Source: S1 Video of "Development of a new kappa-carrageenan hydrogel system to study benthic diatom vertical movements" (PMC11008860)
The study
The authors test transparent hydrogels as three-dimensional scaffolds in which diatoms from intertidal mudflats can be imaged directly, without the sediment that normally hides them.

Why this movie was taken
It shows a natural mixed-species diatom assemblage in a 1.5% kappa-carrageenan gel. Diatoms were collected from mudflat sediment (Bourgneuf Bay, France) with lens tissue. From the text, this appears to be the assemblage treated with the detergent SDS (50 mg/L, with air bubbling) to remove grazers such as nematodes and ciliates, left until the next day and then inoculated on the gel. It was filmed with a digital optical microscope (Keyence VHX-7000); no stain or fluorescent marker is mentioned. Single panel, described as real time. There is no printed clock or scale bar; the age of the gel, the frame interval and the species in view are not given. Many of the file's frames are repeats (about 76 distinct out of 182).

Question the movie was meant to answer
What do individual diatoms of a natural assemblage do inside this gel, and does their behaviour differ from cell to cell?

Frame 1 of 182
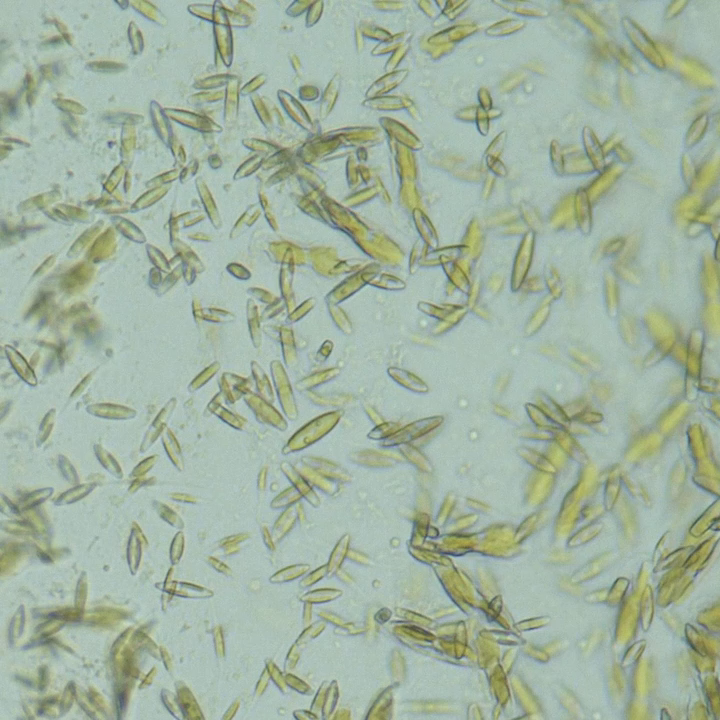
This is a mixed community of mudflat diatoms, mostly boat-shaped pennate cells, each enclosed in a rigid silica frustule that cannot bend or crawl. In raphid pennates, other work attributes gliding to sticky polysaccharide strands secreted through a slit in the wall, the raphe; an actin-myosin system beneath it is thought to pull on them, so the cell slides along its long axis and can reverse. On mudflats, such gliding carries cells up to light at low tide and back down into the sediment. The gel replaces that opaque sediment, so the movie can test whether individual cells glide, pivot, change depth or stay put within it.

The assemblage is dense and diverse: slender and broad spindles lie beside a few small, rounded cells, though species cannot be assigned. Many cells hold well-pigmented plastids, presumably rich in fucoxanthin, while some frustules look pale and may be poorly filled or empty. Sharp outlines overlie blurred ones, so cells occupy several depths, and their long axes point in many directions, with no common heading. Some lie singly with room to move; others are crossed or bundled, perhaps held by shared mucilage. No grazer is evident. One frame cannot show which cells are motile.

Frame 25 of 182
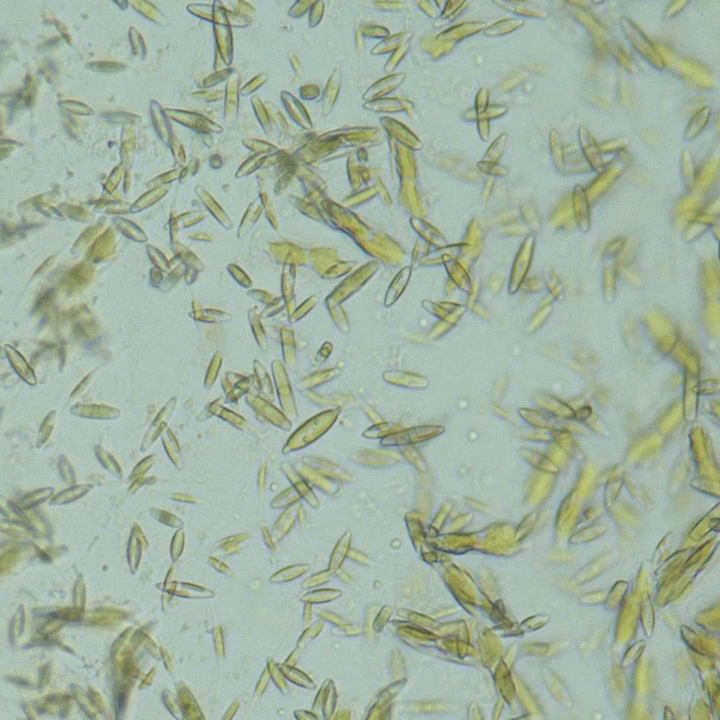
Most active diatoms reorient within the gel rather than travel through it, but at least one glides. An isolated spindle at the left slides steadily along its long axis for about a third of its length, as raphe traction predicts. Near the centre, another cell first eases out from the edge of a cluster along its axis, then swings abruptly from near-horizontal to steeply oblique late in the interval. Such a slow slide followed by a sudden swing suggests that one adhesion gave way while another region stayed held.

Tipping also occurs. Beside the lower bundles, a cell that looked small and round now shows a longer, blunt-ended outline, so it has tipped from nearly end-on toward lying flat. My earlier "small, rounded cells" therefore included at least one upended pennate. In the right-hand cluster a cell does the reverse, shortening to a dark, round profile. An isolated spindle near the centre turns and changes from a pointed to a blunter outline, probably rolling from valve to girdle view.

Most neighbours and the large bundles hold position, which argues against flow or gel drift. In other raphid diatoms, a cell only partly attached pivots about one end (PMC11962607), so local anchoring is a likely cause here. The motionless cells may be resting, stuck or dead.

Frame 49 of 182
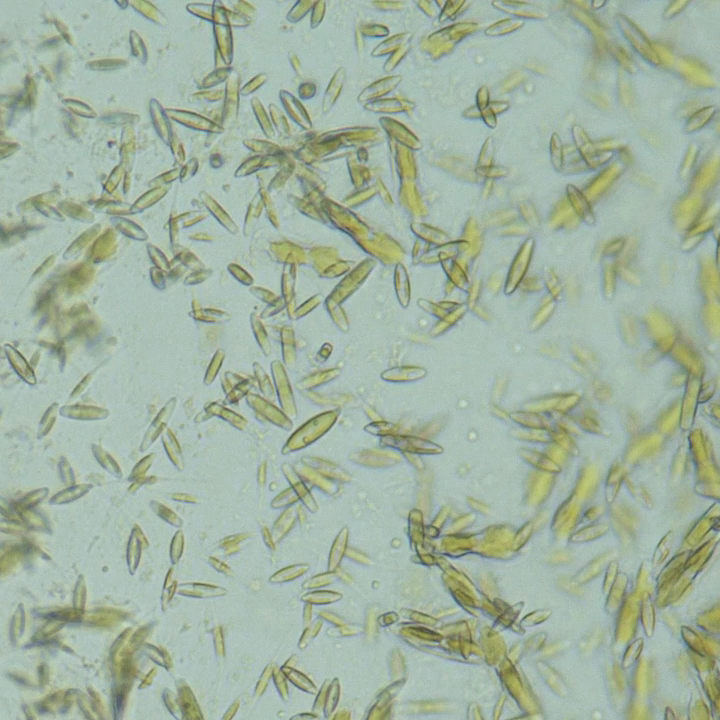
Gliding now involves two diatoms moving in opposite directions. The cell already sliding at the left goes on along its axis for about another fifth of its length, more slowly. In the lower-left area a longer cell starts to slide only midway through the interval, then covers about a quarter of its length and uncrosses from its neighbour. Opposed axial travel is what raphe traction predicts and drift does not.

Pivoting still dominates. Centrally, one spindle swings through upright to lean the other way, while another turns steadily past horizontal with little displacement. The isolated spindle regains its pointed outline, so it has probably rolled back toward valve view. Tipping is reversible in a single cell: beside the lower bundles, the diatom that had lain down becomes short and compact again late in the interval, so it has partly re-upended. Another on the right passes through a nearly end-on stage and lengthens again. The dark, round cell in the right-hand cluster opens into an oval and blurs, perhaps changing depth.

Adhesion that releases or shifts between poles could explain these swings. The bundles as a whole barely move, so activity remains strongly cell-specific.

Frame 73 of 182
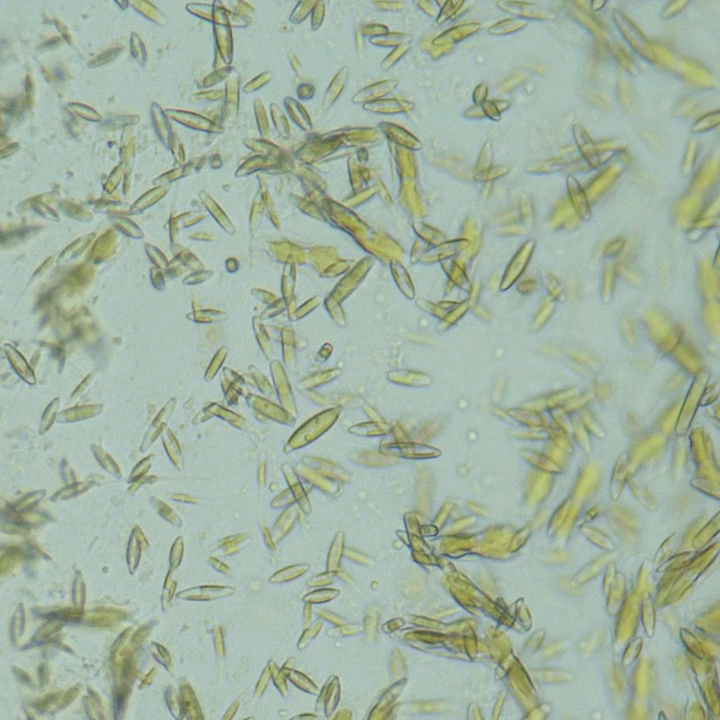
Individual diatoms keep reorienting about nearly fixed positions, and several continue the same rotation for the whole interval instead of jittering. A spindle left of centre shortens steadily to an oval, then to a small dark disc, so it has upended. At the end of a lower bundle, a cell swings progressively from near-horizontal through upright, staying close to its neighbours. Another pale spindle, above and to the right, passes through horizontal to slant the other way. Such sustained, cell-specific turning, in different directions, fits active traction with one region held by mucilage or gel better than Brownian motion, though the anchor itself is not visible.

The isolated central spindle is blunt-ended again and slightly turned, supporting repeated rolling between valve and girdle views. Nearby, two overlapping cells part as one slides away and the other flattens its angle.

Most bundled cells remain in place, perhaps bound by mucilage. Upending could point a cell along the vertical axis used in migration, but no cell here clearly demonstrates a change of depth.

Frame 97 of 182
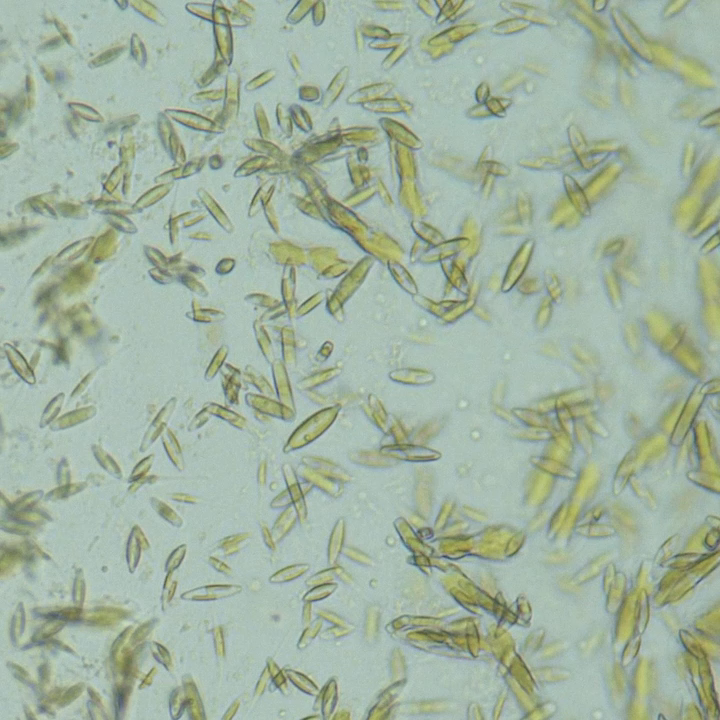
Upending proves reversible: the spindle left of centre that had tipped onto its end begins to lie down again, its dark disc lengthening to an oval early in the interval and then changing little. A cell at the right edge now looks short and rounded, so tipping still runs both ways. Such cells may be sampling directions in the gel, perhaps by reversing raphe traction or shifting adhesion between poles, but no sustained vertical travel is shown.

Pivots reverse too. The pale spindle above and to the right of the lower bundles first steepens nearly to upright, then starts back and late in the interval swings abruptly to horizontal, with its centre staying near the same place. Just below the isolated spindle, another cell turns from near-horizontal to steep with its lower end staying beside its neighbours. The abrupt return suggests a hold suddenly released, whereas the second turn looks like steady traction about a held pole.

In the small group beside the upended cell, members turn while staying in contact, the lowest swinging progressively to a steeper slant. Shared mucilage could link them, or they may simply be pushing on one another. The isolated spindle regains pointed ends, consistent with another roll. The long spindle that had glided at lower left still slips in the same direction, but more slowly. Most neighbours stay put, so the differences remain cell-specific.

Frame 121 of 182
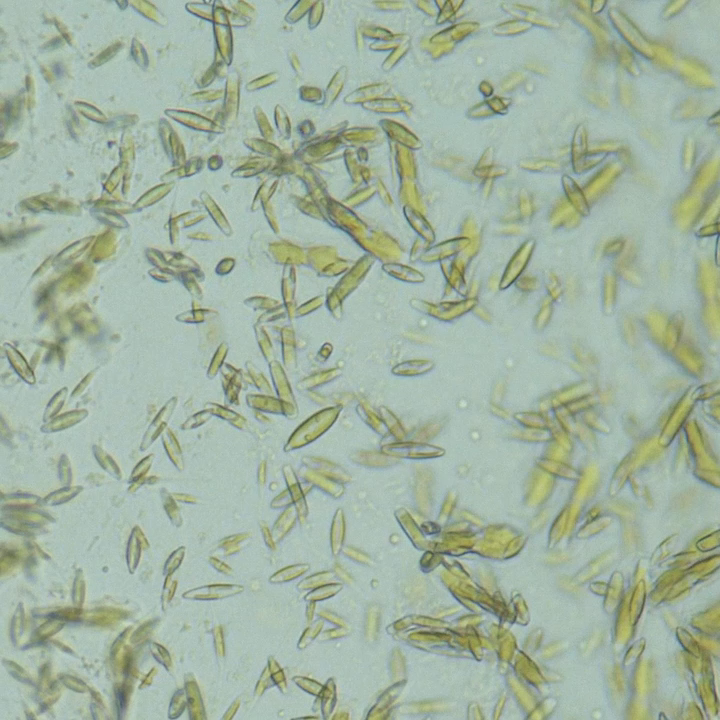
Upending and lying down continue in opposite directions at once, even among bundled cells, so belonging to a bundle does not immobilise every diatom. At the left end of a lower bundle, a cell lying flat shortens into a compact dark oval about midway through the interval, then largely holds that pose. The round cell noted at the right edge does the reverse, opening progressively into an elongated outline. Two more cells, one in the small upper-right trio and one beside the star-shaped cluster, also become nearly end-on.

Beside the lower-right bundle, one of two adjacent cells swings out sideways while its partner stays upright. Their separation suggests locally driven turning, probably raphe traction about a held pole, although pushing by neighbours remains possible. The earlier upended cell left of centre stays a short oval, so it has paused partway. Tipping may change which pole leads into the gel's depth, but no cell yet shows clear vertical travel.

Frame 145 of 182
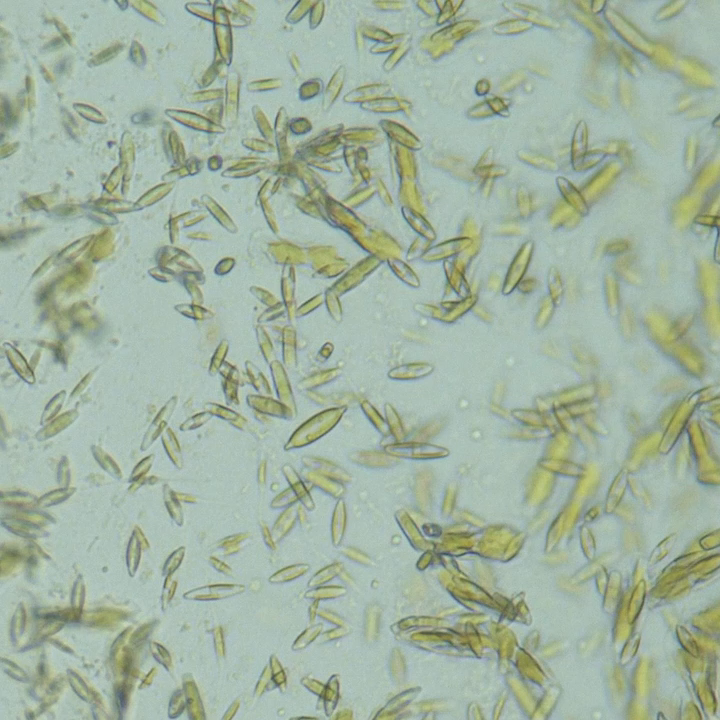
Pairs of touching diatoms now scissor apart, showing that close contact does not lock partners to one heading. Below the central bundle, what looked like one thick cell opens into two, one slanting at a shallower angle and the other standing nearly upright. Separate raphe traction in each cell, with one region held, could do this, though mutual pushing is possible. Within the star-shaped cluster, a long cell comes into view from the dark hub, leaning at first and then swinging upright with its inner end staying at the hub. It may have been lying end-on there, held by one pole.

Tipping continues both ways. Next to the star, a small, nearly end-on cell broadens into an oval and its blocky neighbour becomes more rounded and thick-rimmed. At upper left, a blurred, elongated cell shortens to a compact disc, then begins to lengthen again, its emerging tip sharper than the rest. One end therefore lies nearer the focal plane than the other, which shows tilt through the depth of the gel but not vertical travel.

Gliding is modest: the large central spindle slips only slightly along its axis. The oval cell left of centre remains paused, and most of the large bundles hold position.

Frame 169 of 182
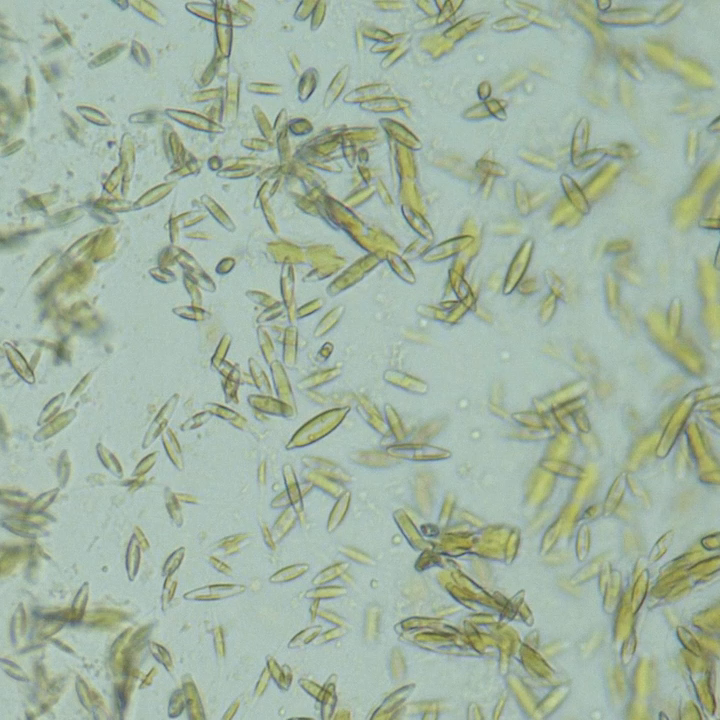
Upended diatoms are lying down again, which strengthens the case for reversible tipping rather than permanent settling on end. The thick-rimmed, rounded cell near the star-shaped cluster opens progressively into an upright, pointed oval. The cell at upper left also goes on lengthening, mostly in the first half of the interval, so its upending was brief.

The largest pivot frees one partner of the scissoring pair below the central bundle. The steep, short cell leaves its neighbour, swings through horizontal and ends slanting the opposite way, while the longer partner stays in place. Near the upper-right bundle, a long spindle also swings from oblique to nearly horizontal. In the small group beside the paused oval cell, one member slides outward, which fits its own raphe traction, though pushing by neighbours could contribute. The isolated spindle turns and becomes blunt-ended, consistent with another roll toward girdle view.

The oval cell itself remains paused, and most bundles barely move. Activity is therefore still cell-specific, with reorientation outweighing travel and no demonstrated vertical migration.

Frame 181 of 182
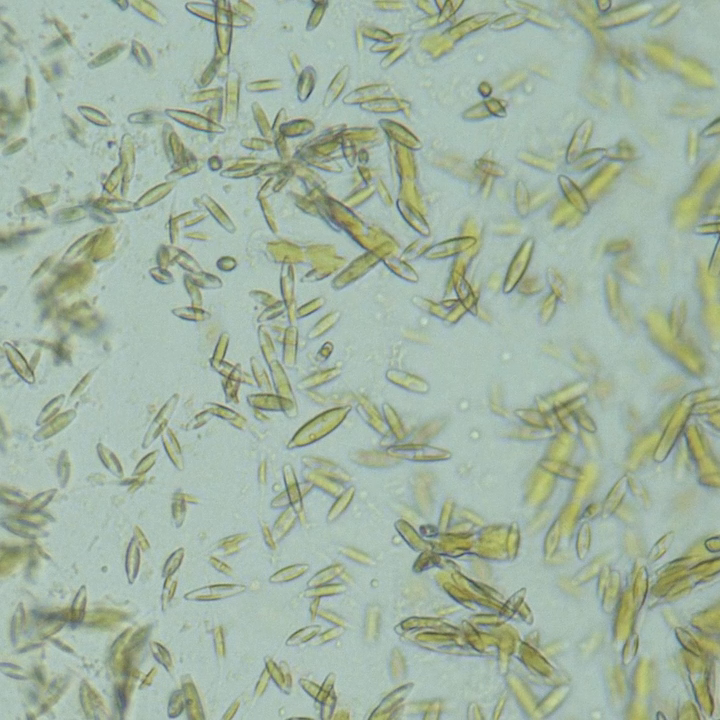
The diatoms end the film as they began, reorienting individually without a shared heading. Tipping still runs both ways: a thick-rimmed, nearly end-on cell within the star-shaped cluster lengthens progressively into a near-horizontal oval, while the small cell in the upper-right trio rounds up into a compact dark disc. The oval cell left of centre is not wholly paused, because it turns and becomes slightly rounder.

In its neighbouring group, what looked like one long diagonal cell resolves into two overlapping diatoms as the lower one swings toward horizontal. Independent raphe traction could separate them, although mutual pushing is possible. The isolated spindle regains rounded, tapering ends, consistent with another roll toward valve view.

Gliding is slight, and most large bundles hold position. The gel therefore permits pivoting, tipping and probable rolling, with behaviour differing clearly between cells. Vertical migration remains undemonstrated, and immobility cannot distinguish resting, trapped or dead cells.

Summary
This mixed community of mudflat diatoms moves as individuals, mainly by pivoting and tipping with little travel. Each rigid frustule must turn as a unit. In raphid diatoms, other work attributes gliding to mucilage strands secreted through the raphe and probably pulled by actin-myosin (PMC11420354). On smooth surfaces, five benthic species mostly glided and pivoted less often, turning about one end when only partly attached (PMC11962607). The abundance of pivoting here suggests that gel or mucilage often holds one region of a cell; neither anchor nor strands are visible.

Cells begin scattered, crossed and bundled, with no common heading (frame 1). By frame 25 one cell glides about a third of its length; by frame 49 it and a second cell slide in opposite directions. Each covers about half its length over the film but slows strongly. Some pivots are steady, while others are abrupt after a pause or slow movement, as if a hold were released. Through frame 97, a cell left of centre upends, then partly lies down. From frames 121 to 145, touching partners scissor apart, and by frame 169 one swings free. From frames 145 to 181, two foreshortened cells near the star-shaped cluster lie down while others stay upended. Most large bundles hold position. The file gives no clock, so speeds cannot be calculated.

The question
The movie answers partly. Behaviour clearly differs from cell to cell: neighbours pivot, tip, probably roll, glide or stay still at the same time. Frame 49 best shows opposed gliding, frames 73–97 upending and its reversal, frames 145–169 partners separating, and frames 169–181 a foreshortened cell lying down. Opposite movements beside static neighbours argue against gel drift or flow.

The movie does not show sustained vertical travel, because one focal view gives little depth information. It also cannot say whether behaviour follows species, since none are identified, or whether still cells are resting, trapped or dead.

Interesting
1. One cell above the star-shaped cluster stays short through frame 145, alternating between blocky and round outlines, then opens into a pointed oval by frame 169; a smaller disc to its left stays round throughout. Upending may be a lasting but not motionless posture, perhaps preceding vertical movement. Confidence is moderate for the first cell and low for the second, which may simply be a round species. Focal stacks under changing light would test this.

2. The star-shaped cluster looks more radial by frame 145, with several cells pointing at a common centre and one swinging upright from the hub. Shared mucilage could hold their inner poles while the outer ends swing. Confidence is low to moderate, because crowding could do the same. Lectin staining of mucilage and cell tracking would help.

3. The isolated spindle near the centre alternates between pointed and blunter outlines, suggesting repeated rolling about its long axis. Rolling could bring its raphe to a new contact. Confidence is moderate, since tilt or focus contributes. Three-dimensional imaging, with and without an actin inhibitor such as latrunculin, would test whether it is active.

